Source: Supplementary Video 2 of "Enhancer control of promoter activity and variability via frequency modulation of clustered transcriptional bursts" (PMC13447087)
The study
The authors use live-cell imaging in mouse embryonic stem cells to ask how the genomic distance between an enhancer and its promoter affects transcription. A Sox2 promoter drives an EGFP reporter gene placed in a 'neutral' region of chromosome 15, and the Sox2 control region (SCR) enhancer is reinserted at different distances in different clones.

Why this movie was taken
It shows clone 5F11, with the enhancer 149 kb from the promoter; a companion movie shows a 5 kb clone. The reporter RNA carries 24 MS2 stem-loops, bound by MCP-HaloTag labelled with Janelia Fluor 549 (grey). Unbound MCP gives a diffuse nuclear background; a site of active transcription would be a diffraction-limited spot. Single panel, maximum projection of a 10 µm z stack (planes 300 nm apart), oblique illumination, one stack every 30 s. The printed clock runs from 00:00:00 to 04:00:30. Experiments lasted 5 h and the first hour was dropped from analysis; whether this clip starts after that hour is not stated. Scale bar 10 µm.

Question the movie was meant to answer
Do transcription spots appear in these cells, and if so when, how often, for how long, and how alike are different cells?

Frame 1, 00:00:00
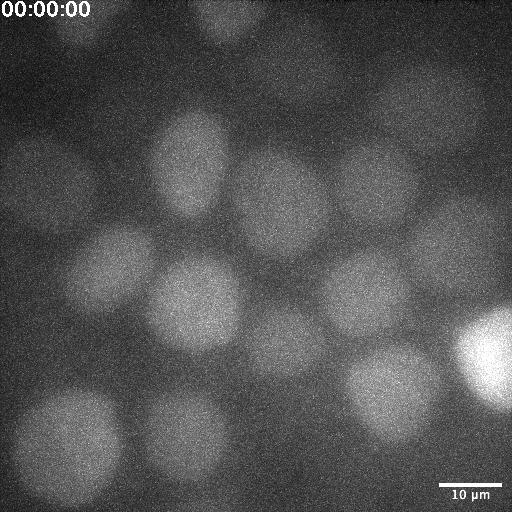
These mouse embryonic stem cells carry a Sox2 promoter driving an EGFP reporter on chromosome 15, with the SCR enhancer 149 kb away. In stem cells the SCR is bound by pluripotency factors and activates Sox2. To act on this promoter it presumably has to come near it through chromatin folding and motion, and such encounters generally become rarer as genomic separation grows. When polymerases do fire, usually in bursts, each nascent RNA displays 24 MS2 loops that gather MCP-HaloTag, so several transcripts at one locus should stand out as a single point. The movie asks how often a promoter this far from its enhancer reaches that state.

At the start, no nucleus shows a convincing transcription spot. In each of the roughly fifteen nuclei, MCP is spread smoothly, as expected for unbound coat protein, so the reporter appears silent or is making too few transcripts at once to detect. The cells hold very different amounts of labelled MCP, most obviously the intense nucleus cut off at the edge of the field. That reflects coat-protein expression or dye uptake, not reporter activity, and a weak spot could be hidden there. One time point cannot separate a permanently silent promoter from one between bursts.

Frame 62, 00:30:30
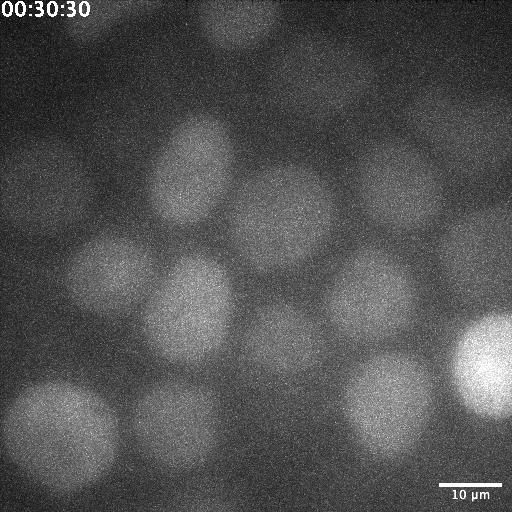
One cell's promoter has fired and fallen silent again, so the 149 kb reporter can be activated in at least this cell and was between active periods at the start. In the fairly MCP-rich nucleus left of the field's centre, a single point near the nuclear edge appears at 20:30, recurs in nearly every stack and is last clear at 26:30, so this episode lasted about 6 minutes. Its position shifts in the same sense as the nucleus turns, as a chromosomal locus would.

That persistence probably reflects several polymerases initiating in succession, since one transcript of a short reporter should usually finish within a few minutes. As initiation stops, finished RNAs leave the locus and the focus dissolves. Whether the SCR touched the promoter cannot be seen here; at the endogenous gene, Sox2 bursts did not track with SCR proximity (PMC6534382).

It is not the only active cell. A dim nucleus near the right-hand margin, above the intense one, shows a point from 1:30 to 4:00, and the large lower-left nucleus a fainter one from about 2:30 to 4:00. Firing is thus brief and scattered among cells, with no sign that neighbours switch on with the central one.

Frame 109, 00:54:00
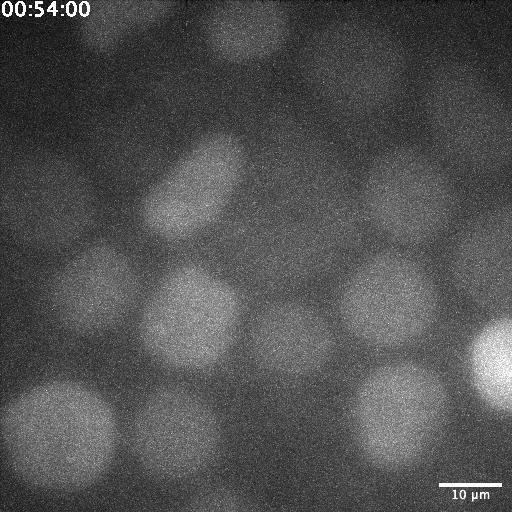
The cell just above the field's centre has probably entered mitosis. Its nucleus, one of the larger ones as expected late in the cell cycle, keeps a boundary until about 43:30. By 45:30 the MCP has spilled into a wide, dim area that fills the space between its neighbours, and it is still there at 54:00. A loss within about 2 minutes fits nuclear envelope breakdown, which lets nuclear coat protein mix with the cytoplasm. Chromosomes are unlabelled, so the mitotic stage cannot be read, and no daughter nuclei have formed. In other cells, condensing chromosomes lose most transcription, so this reporter is probably shut off regardless of its enhancer.

The cell that fired early has meanwhile fired again. After about 17 minutes without a detected spot, a point returns near its nuclear edge from 44:00 to 46:30, and once more from 51:00 to 52:30. The promoter therefore cycles between short active periods and silence rather than firing once. A second cell, the smaller nucleus to its upper left, joins with a point from 42:30 to 43:30. Each episode lasts only one to three minutes, as if few polymerases were released each time. The remaining nuclei show no lasting spot.

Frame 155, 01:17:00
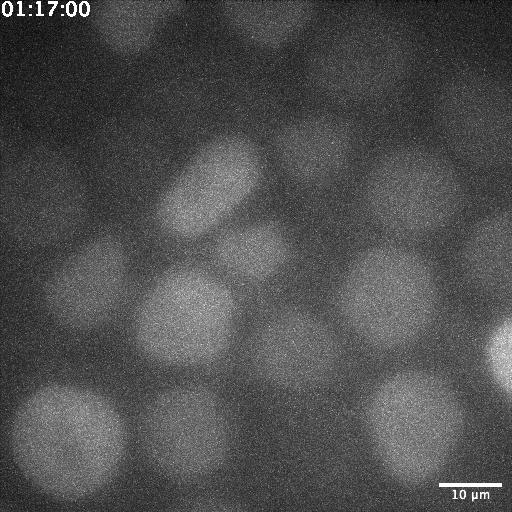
The mitotic cell has completed nuclear division, which confirms the earlier reading of envelope breakdown. Its MCP stays dispersed until about 01:01:30, resolves into two faint regions at 01:05:30, and by 01:17:00 fills two distinct, small nuclei, one beside the elongated nucleus and the other wedged just below it. Mixing with the cytoplasm thus lasted roughly 20 minutes. The gradual sharpening suggests that new envelopes sealed around each chromosome set and nuclear import then reconcentrated the coat protein. The lower daughter looks brighter, possibly because it is more compact or holds more MCP; this says nothing about transcription. Neither daughter shows a spot, and their promoters may still be recovering.

Elsewhere this is an active period. The MCP-rich cell that fired before carries a flickering point at its nuclear edge from 01:07:00 to 01:15:30, its longest episode yet. A nucleus at the field's upper edge fires from 01:07:30 to about 01:11:30 and the elongated nucleus from 01:10:30 to 01:13:00, so three cells are briefly on together. Their starts differ by minutes, so chance overlap is the simplest reading. The smaller left-hand nucleus shows a point from 57:00 to 58:00 at about the place where it fired 13 minutes earlier, probably the same locus switching on again.

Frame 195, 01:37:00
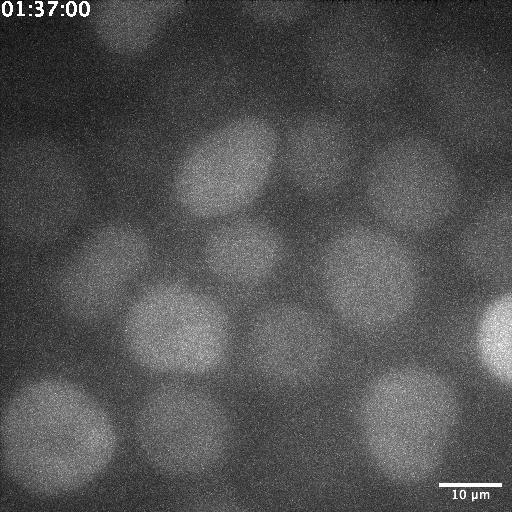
The MCP-rich cell left of centre keeps returning to its active state. A point at its nuclear edge, at the corner nearest the lower daughter, is present on and off from 01:21:30 to 01:26:30 and again from 01:29:00 until it fades at about 01:35:00. Since its first firing at 20:30 this site has been detectable in roughly a third of the stacks, in episodes of about 2 to 9 minutes. The spot often drops out for one stack and returns in place, so a single blank stack is no proof that transcription stopped.

The two daughters are settling into early interphase without visible reporter activity. The lower daughter's nucleus changes from a flattened oval at 01:17:00 to a rounder, slightly larger shape by 01:37:00, while its MCP looks a little fainter. This fits import-driven swelling and chromatin decondensation, with coat protein spread through a larger volume, although rotation could also alter the outline.

The elongated nucleus above them also broadens, probably by relaxing or turning among its neighbours.

A sharp point in one dim upper nucleus at 01:33:30 exists in that stack alone. Such isolated points are no commoner inside nuclei than outside, so it is probably noise. No other cell fires convincingly here.

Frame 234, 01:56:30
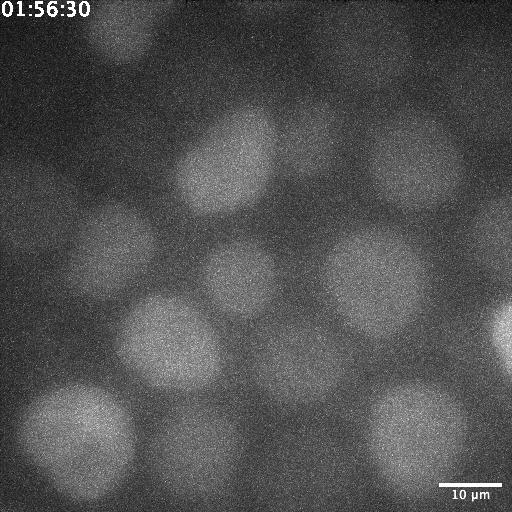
The reporter falls silent across the field: no nucleus holds a lasting point between 01:37:00 and 01:56:30. The most telling case is the cell that had been firing repeatedly for over an hour. Its nucleus turns and changes outline, but its promoter has now gone about 20 minutes without a lasting spot; a point at its margin near 01:56:00 is too brief to count. Bursts in this cell therefore seem grouped into an active period followed by a longer pause, as if a slower step decides whether the promoter can burst at all.

The lower-left nucleus contains broad lighter and darker areas that shift as it moves and changes shape. They are far too wide for one locus; the darker area is probably a nucleolus, or thinner nuclear volume, holding less free MCP, rather than a change in transcription.

The lower daughter moves away from the elongated nucleus and is still enlarging slowly, from a projected area near 80 to about 95 µm², as its MCP dilutes. The upper daughter looks dimmer and less distinct, perhaps because it is shifting in depth. Neither shows a spot some 40 minutes after their nuclei became distinct. Most genes in mouse stem cells resume within 20 to 40 minutes of release from mitotic arrest (PMC9827546), so recovery from mitosis alone becomes a less likely explanation for their silence.

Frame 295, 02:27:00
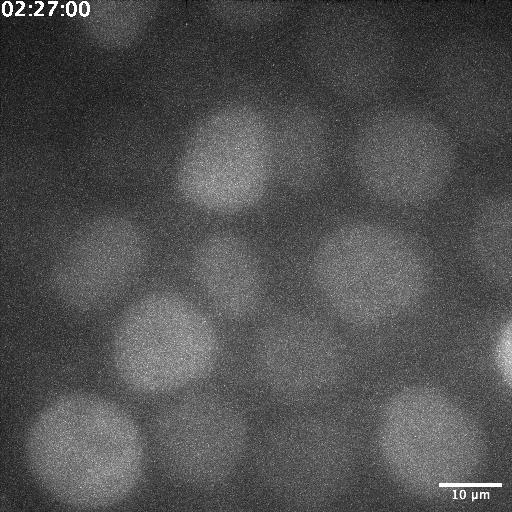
The 149 kb reporter stays undetected for another half hour: no nucleus holds a convincing, lasting point. Searching every stack rather than a few gives the same answer, so only very weak bursts could be missed. The cell that fired repeatedly until about 01:35:00 has now been quiet for over 50 minutes, much longer than the gaps between its earlier bursts, which supports a slow change in the promoter's readiness rather than a chance pause. A speck near the lower-left nucleus lies outside it and is not a transcription site.

The lower daughter's nucleus narrows from round to oval, squeezed or rotated among its neighbours, while its upper sister appears broader but faint. Both remain silent 70 minutes after becoming distinct, so post-mitotic recovery now explains little.

The dim nucleus at the left margin keeps its outline until about 02:07:00 and loses it by 02:09:00, leaving a broad haze. Such a fast loss with spreading probably marks nuclear envelope breakdown, although movement out of depth is not excluded.

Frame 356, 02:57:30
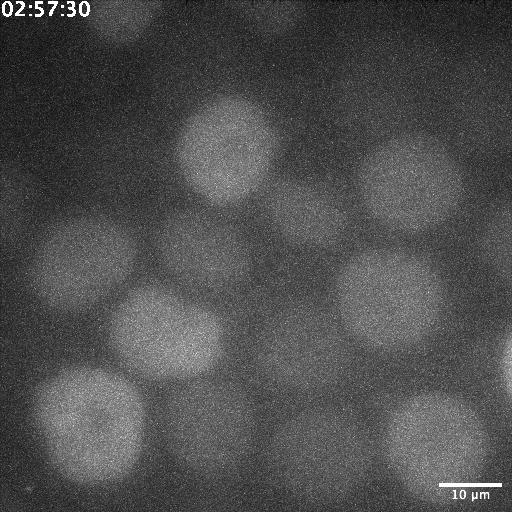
The MCP-rich cell left of centre has probably reactivated its reporter after about an hour of silence. A faint point sits near its nuclear margin in most stacks from 02:34:30 to 02:37:00, and a clearer one from 02:52:00 to 02:54:30. Each recurs over several stacks, which makes isolated noise unlikely, but both are weaker than its earlier bursts. The promoter thus seems able to leave a long quiet state without the cell dividing. The nucleus becomes indented but keeps its boundary, so it is deforming, probably under pressure from neighbours, rather than dividing.

The two daughters stay silent about 100 minutes after becoming distinct, while the upper one moves clear of the elongated nucleus and the lower one dims.

Two dim cells are passing through mitosis. At the left margin, a small faint nucleus emerges from the haze by about 02:39:00, some 30 minutes after the earlier one dispersed, which favours rebuilding after division over a return into depth. A dim upper-right nucleus loses its outline between about 02:30:00 and 02:33:00 and spreads into a wider haze, probably as its envelope breaks down.

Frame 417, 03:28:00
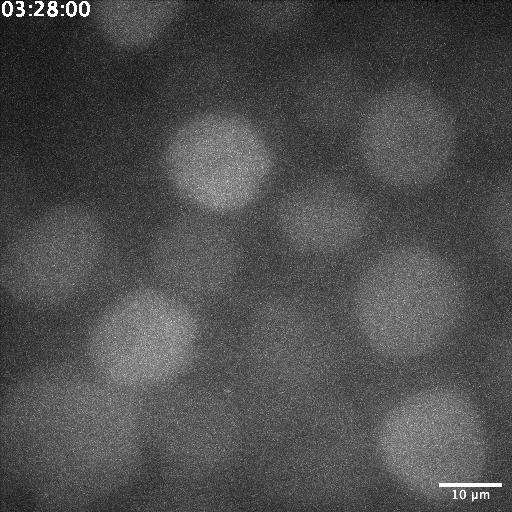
Two more cells turn on the reporter. The lower-right nucleus, silent until now, carries a strong point from 03:06:30 to about 03:10:00, a clear burst of under five minutes. In the dim nucleus beside the lower-left cell, a point appears near the margin at about 03:12:30 and recurs at nearly the same place through 03:28:00. It is faint, but its return over 15 minutes favours a transcription site with repeated initiation over isolated noise. The cell that fired early shows nothing further and regains a smooth outline, supporting transient deformation. The earlier daughters remain silent more than two hours after becoming distinct, so cells of one clone differ widely.

The lower-left cell has probably entered mitosis. Its nucleus rounds up by 03:13:00, still has a boundary at 03:24:00, and by 03:26:00 its MCP fills a broader, dimmer area, so the envelope probably broke down within 2 minutes. Just beforehand, its MCP-poor region becomes a sharp, elongated hollow. Because nucleoli usually disassemble in prophase, this could instead be an envelope fold, which weakens my nucleolus reading.

A dim nucleus between this cell's neighbour and the lower-right cell loses its outline between 03:10:00 and 03:12:00, probably another mitosis. Two small nuclei appear at the upper right by about 03:10:00, plausibly the daughters of the cell that dispersed there some 35 minutes earlier.

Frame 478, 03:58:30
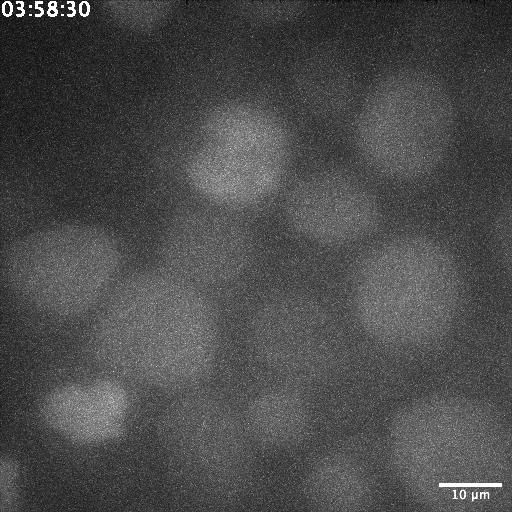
The lower-left cell is leaving mitosis as two others enter it. Its MCP becomes a smaller oval by 03:43:00 and concentrates in a compact, lobed nucleus by 03:48:30, about 20 minutes after dispersal, as expected when a resealed envelope resumes import. Its sister may be the nucleus emerging at the field's corner. The MCP-rich cell left of centre, the early-firing one, loses its nuclear boundary between about 03:40:00 and 03:42:00, then its MCP area rounds up, fitting mitotic rounding. The lower-right cell follows at about 03:45:00. The dim nucleus that dispersed near 03:11:00 is rebuilt as two small nuclei from about 03:36:00 to 03:40:00, one between these cells and one at the field's lower edge.

The dim nucleus beside the lower-left cell is now in the longest active period of any cell. Its point is detected in nearly every stack from 03:28:30 to 03:40:30, near the same part of the nuclear margin, so polymerases probably keep initiating there. It wanders about twice as far between stacks as the early cell's site did, so a particle at the margin is not excluded. From 03:44:30 to about 03:53:30 points return more sparsely, but jump by up to about 3 µm in one interval; these may be different objects rather than one locus. The new daughter nucleus shows no spot, so firing still appears cell-specific.

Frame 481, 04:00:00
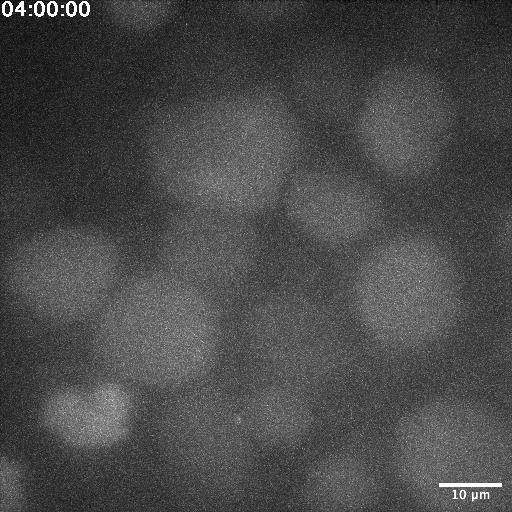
Another cell, the brightest one above the field's centre, has just entered mitosis, and its nuclear envelope breaks down within about a minute. At 03:58:30 its MCP is still held in a bounded nucleus, deeply indented on one side. By 03:59:00 a haze appears beside that indentation, and by 04:00:00 the MCP has thinned into a wider, dimmer area as it mixes with cytoplasm. In other cells, microtubule motors dent and tear the envelope at prometaphase onset, so the indentation may be where rupture began. This is the formerly elongated nucleus that fired near 01:11:00; it shows no spot in the minute before breakdown.

A point becomes clear at 04:00:00, faintly preceded at 03:59:30, at the margin of the dim nucleus near the lower-left daughter. This is apparently the same nucleus as before, so its reporter may be resuming after about four minutes without a clear spot, although the point lies close to the gap with its neighbour and could be a particle.

The lower-left daughter stays notched and shows no spot, as expected of a newly re-formed nucleus still expanding. The other nuclei remain silent.

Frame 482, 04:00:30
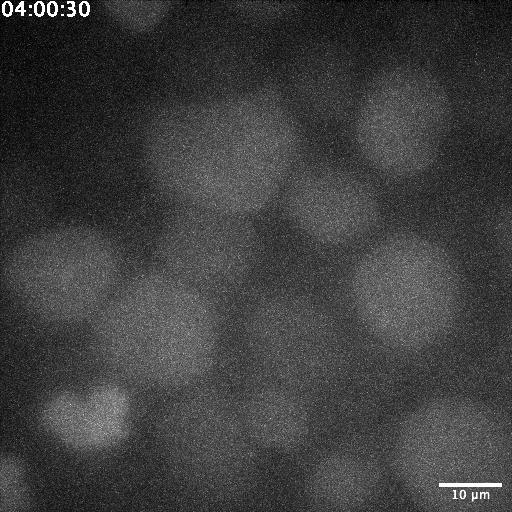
The point at the margin of the dim nucleus near the lower-left daughter is not seen in this last stack, 30 seconds after it was clear. That alone does not show that firing stopped or that the point was a particle. The early cell's undoubted site also vanished for single stacks and returned in place, and this final stack is dimmer overall, which would hide a weak site. A locus with one or two RNAs could also fade this fast. The possible resumption therefore stays undecided.

The cell that has just entered mitosis keeps its MCP dispersed, perhaps more evenly now as it mixes with cytoplasm. The lower-left daughter remains notched and without a spot.

Over these four hours, the reporter fires in short episodes of about one to nine minutes in at least six cells, and one of them burst repeatedly between 20:30 and 01:35:00 before a long quiet period. A seventh, dim nucleus probably stayed active for half an hour late on. Most nuclei are nevertheless silent at any moment, and several, including the two early daughters, never fire visibly even in interphase, so mitosis cannot explain it. Infrequent activation by an enhancer 149 kb away probably does. In related lines on the same chromosome, greater enhancer distance lowered expression, and a model attributed this to less frequent bursts (PMC9021019).

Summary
In these stem cells, the SCR presumably has to act across 149 kb, through chromatin folding and motion, to fire the Sox2 promoter. A detectable site needs enough nascent RNAs, each carrying MS2 loops, to gather MCP above the free nuclear pool. At 00:00:00 no nucleus shows one. The MCP-rich cell left of centre then fires repeatedly: 20:30 to 26:30, 44:00 to 46:30, 51:00 to 52:30, 01:07:00 to 01:15:30, 01:21:30 to 01:26:30 and 01:29:00 to 01:35:00. It stays quiet for about an hour, with weaker probable episodes near 02:35:00 and 02:53:00. At least five other cells fire briefly, and a dim nucleus beside the lower-left cell carries a probable site from 03:12:30 to 03:40:30.

The cells meanwhile grow, move and divide. One loses its nuclear envelope near 45:00 and has two daughter nuclei by 01:17:00, which show no spot for the rest of the movie. Seven more probably enter mitosis between 02:08:00 and 04:00:00, including the early-firing cell at about 03:41:00. MCP disperses each time and re-enters small nuclei some 20 to 35 minutes later where this can be followed.

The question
Spots do appear, in a minority of nuclei at any moment. Convincing ones occur in six cells: the early-firing cell, a right-margin nucleus (1:30 to 4:00), the small left-hand nucleus (42:30 to 43:30 and 57:00 to 58:00), an upper-edge nucleus (01:07:30 to 01:11:30), the elongated nucleus (01:10:30 to 01:13:00) and the lower-right nucleus (03:06:30 to 03:10:00). Episodes last about 1 to 9 minutes. Cells are unlike: one was detectably on in about a third of the stacks between 20:30 and 01:35:00, several fired once or twice, and many never did. Three overlapped near 01:11:00, but their starts differed, so nothing shows coordination. Points seen in a single stack were as common outside nuclei as inside and are not counted.

In the companion 5 kb clone, with a similar number of nuclei, the same spot search over the same four hours found about 2.5 times as many lasting runs and three times as many frames with one. This agrees with rarer firing at 149 kb, and with earlier lines at this locus in which expression fell with distance and modelling assigned the fall to burst frequency (PMC9021019). It is one field per clone, however. Weak spots may be lost in the MCP background, and spots flicker between stacks, so true burst rates and durations are not measured here.

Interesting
First, bursts in the early-firing cell cluster in a 75-minute window followed by about an hour of silence, while similar neighbours stay off. A slow promoter state, or a lasting chromatin arrangement that favours enhancer contact, could set this. Confidence is high for the repeated firing and low for the cause. Longer tracking of many cells, with the enhancer and promoter labelled, would test it.

Second, mitoses crowd the end: three probable envelope breakdowns occur before 03:00:00 and five between 03:10:00 and 04:00:00. Related colony cells may share cell-cycle timing, or this may be chance. Confidence is moderate for the mitoses and low for synchrony. Lineage tracking with a cell-cycle reporter and a histone marker across many colonies would test it.

Third, the lower-left daughter nucleus stays deeply notched from 03:48:30 to 04:00:30, whereas the earlier daughters look smoother. Its envelope may have sealed around unevenly gathered chromosomes, or neighbours may press on it. The shape is clear, the cause uncertain. Labelled lamin and histone, with longer imaging, would show whether it rounds up and whether chromosomes lag.

